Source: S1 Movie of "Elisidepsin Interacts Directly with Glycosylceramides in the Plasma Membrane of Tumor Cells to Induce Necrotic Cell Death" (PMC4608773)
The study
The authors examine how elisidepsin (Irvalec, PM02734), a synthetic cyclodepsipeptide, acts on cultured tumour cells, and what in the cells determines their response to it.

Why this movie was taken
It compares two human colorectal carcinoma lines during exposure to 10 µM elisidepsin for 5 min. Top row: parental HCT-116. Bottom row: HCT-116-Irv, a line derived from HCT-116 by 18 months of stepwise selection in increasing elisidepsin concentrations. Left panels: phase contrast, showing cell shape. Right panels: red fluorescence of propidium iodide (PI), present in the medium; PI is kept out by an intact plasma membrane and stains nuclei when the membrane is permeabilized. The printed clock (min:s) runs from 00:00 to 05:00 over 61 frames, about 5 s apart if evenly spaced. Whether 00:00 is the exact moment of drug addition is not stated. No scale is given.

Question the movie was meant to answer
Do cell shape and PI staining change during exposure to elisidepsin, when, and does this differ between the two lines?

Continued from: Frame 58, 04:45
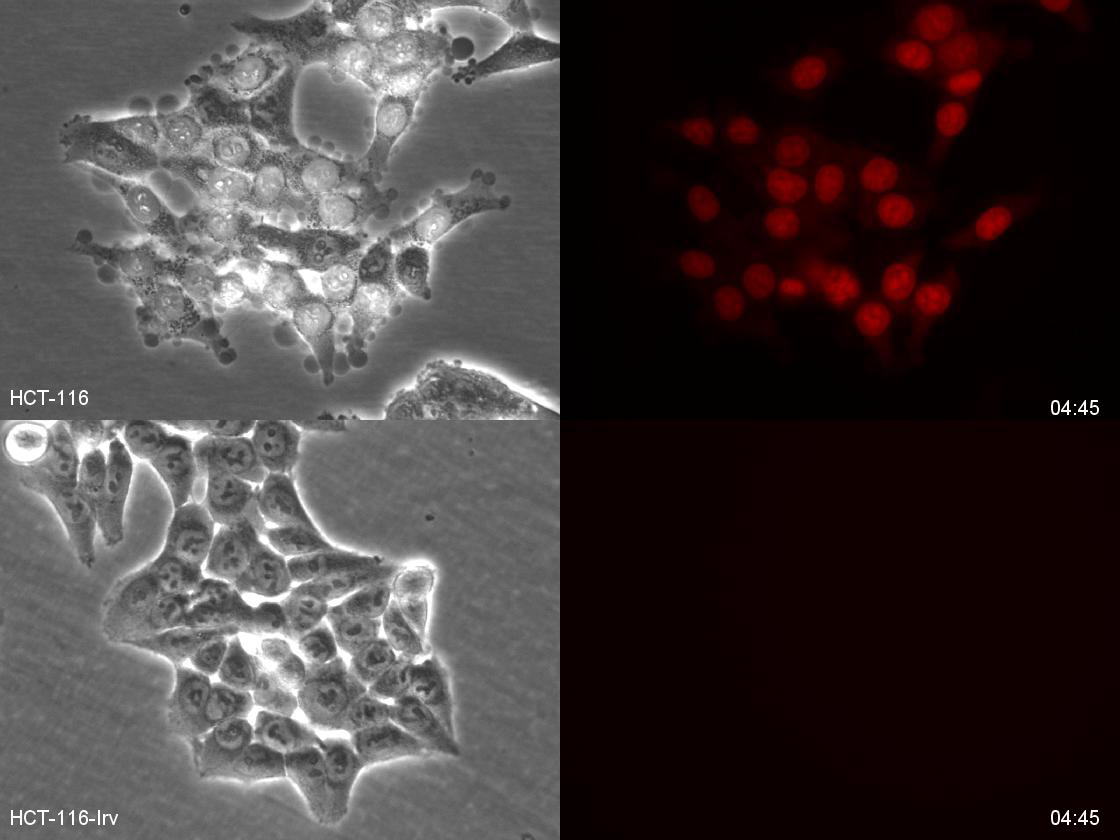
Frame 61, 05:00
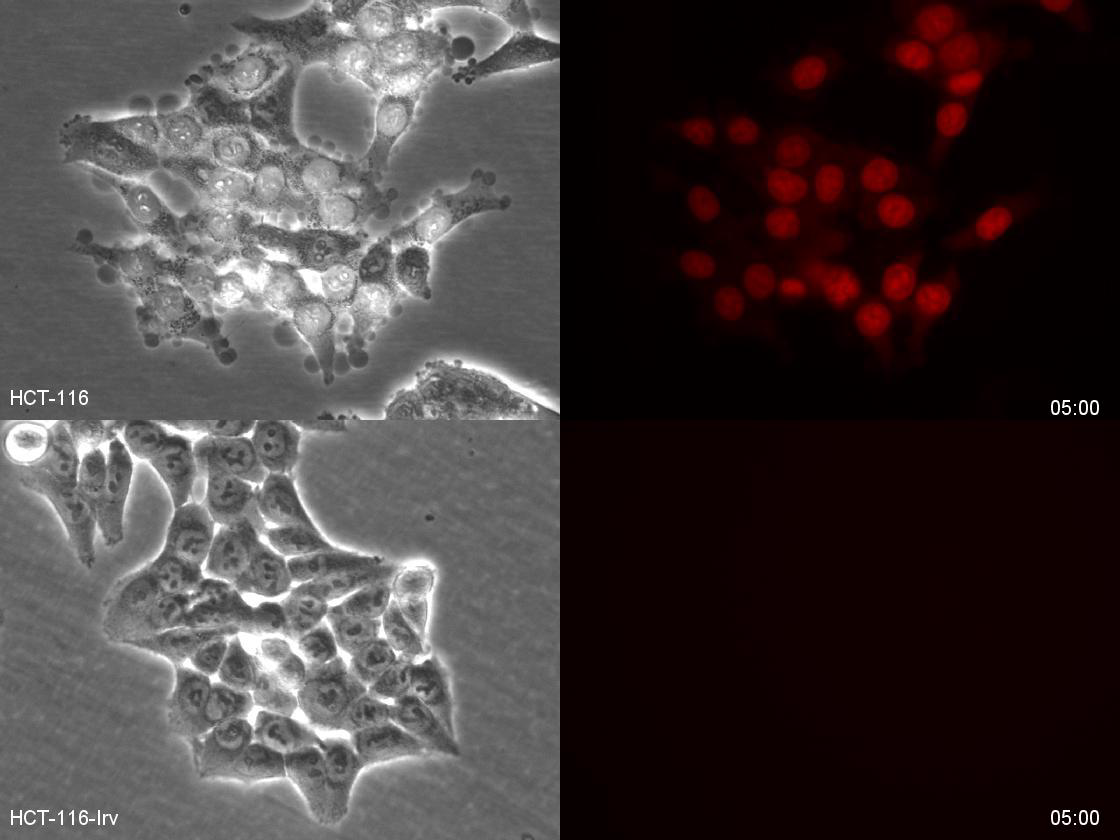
Membrane failure in the parental colony has slowed but not stopped by the end of the record. The clearest change is over the inner end of the long central cell, where a diffuse glow keeps strengthening as the dark cytoplasm pales slightly. A cell that had resisted for more than four minutes is therefore probably beginning to leak. The dye does not spread to the stained-free nucleus at the other end, so this end may be a separate, overlapping cell. In the upper-right group, the last HCT-116 cell to resolve a stained nucleus gains only slightly more PI, approaching the plateau the others hold. Blebs barely change. The dark pair and the lower-right group still exclude PI; the movie ends too soon to show whether they are delayed or spared.

Permeabilized cells remain spread and attached, so their barrier was lost without cell collapse. HCT-116-Irv cells stay PI-negative and form no growing blebs throughout; their small changes are one rounded cell's outline and a cleft between neighbours. Their resistance therefore probably acts at or before membrane damage. In a lung line selected in the same way, labelled drug did not detectably bind most resistant cells' membranes [PMC3083409], which would fit reduced binding here too. Altered lipids or very effective repair are not excluded; this movie cannot distinguish these.

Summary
An intact plasma membrane excludes PI and lets ion pumps hold cell volume. In parental HCT-116 cells this barrier fails cell by cell during exposure to elisidepsin. At 00:00 all cells are sealed. The first parental cells glow with PI by about 00:15-00:20, and three have stained nuclei at 00:45. Stained nuclei then rise to about fifteen at 02:45, about twenty-three at 03:25, mid-twenties by 04:05, and little more by 05:00. Individual cells usually repeat one sequence: diffuse dye, then nuclear capture, while cytoplasm pales and nucleoli turn bright, probably through dilution or loss of soluble contents; in another tumour line the drug does release a preloaded cytoplasmic dye [PMC3083409]. Blebs grow on many cells, sometimes well before PI enters, so ion and water leakage probably precedes larger lesions. Permeabilized cells nevertheless stay spread and attached, and nuclear PI plateaus in most. Some parental cells, including a separate lower-right group, still exclude PI at the end, and one end of the long central cell is only beginning to glow. HCT-116-Irv cells stay dark, sealed and free of growing blebs; only one rounded central cell changes outline and a narrow cleft opens between neighbours.

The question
Yes: parental cells change in both shape and PI staining, and HCT-116-Irv cells show neither response. Blebbing and the first PI-positive cells are evident by 00:45; 02:45 shows widespread blebs and staining, and 04:05 and 05:00 show a slowing spread with some cells spared or delayed. The lower panels remain PI-negative at every time. The movie answers the comparison clearly for these two fields over 5 min. It answers timing only partly, because the moment of drug addition is not stated and there is no drug-free control or replicate field. It shows no PI-positive control for the resistant panel and does not reveal the resistance mechanism.

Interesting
1. Blebs precede PI entry in the lower-left parental pair, and most strikingly in an upper-right cell: its blebs are round by 00:15, yet its nucleus stains only at about 04:30. Small lesions may pass ions and water first, then enlarge or accumulate. I am fairly confident of the order, less of the cause. Test with sodium and calcium reporters, graded-size dyes and osmotic protectants.

2. Touching parental cells fail minutes apart: the dark pair still excludes PI at 05:00 beside stained neighbours, and the long central cell first glows, at one end, after about 04:35. This variation is clear; differences in membrane lipids, drug binding or repair are guesses. Test with labelled elisidepsin, lipid imaging, calcium removal to impair repair, and cell-cycle reporters.

3. HCT-116-Irv cells already form a tighter, more polygonal sheet at 00:00, while parental cells are often spindle-shaped. Selection may have altered adhesion along with the membrane, or density may explain it. Resistant lung cells selected in the same way mostly failed to bind labelled drug [PMC3083409], so a membrane change is plausible here. Confidence in the shape difference is low with one field each. Test with density-matched cultures, junction markers, labelled drug, lipidomics and several independent resistant clones.

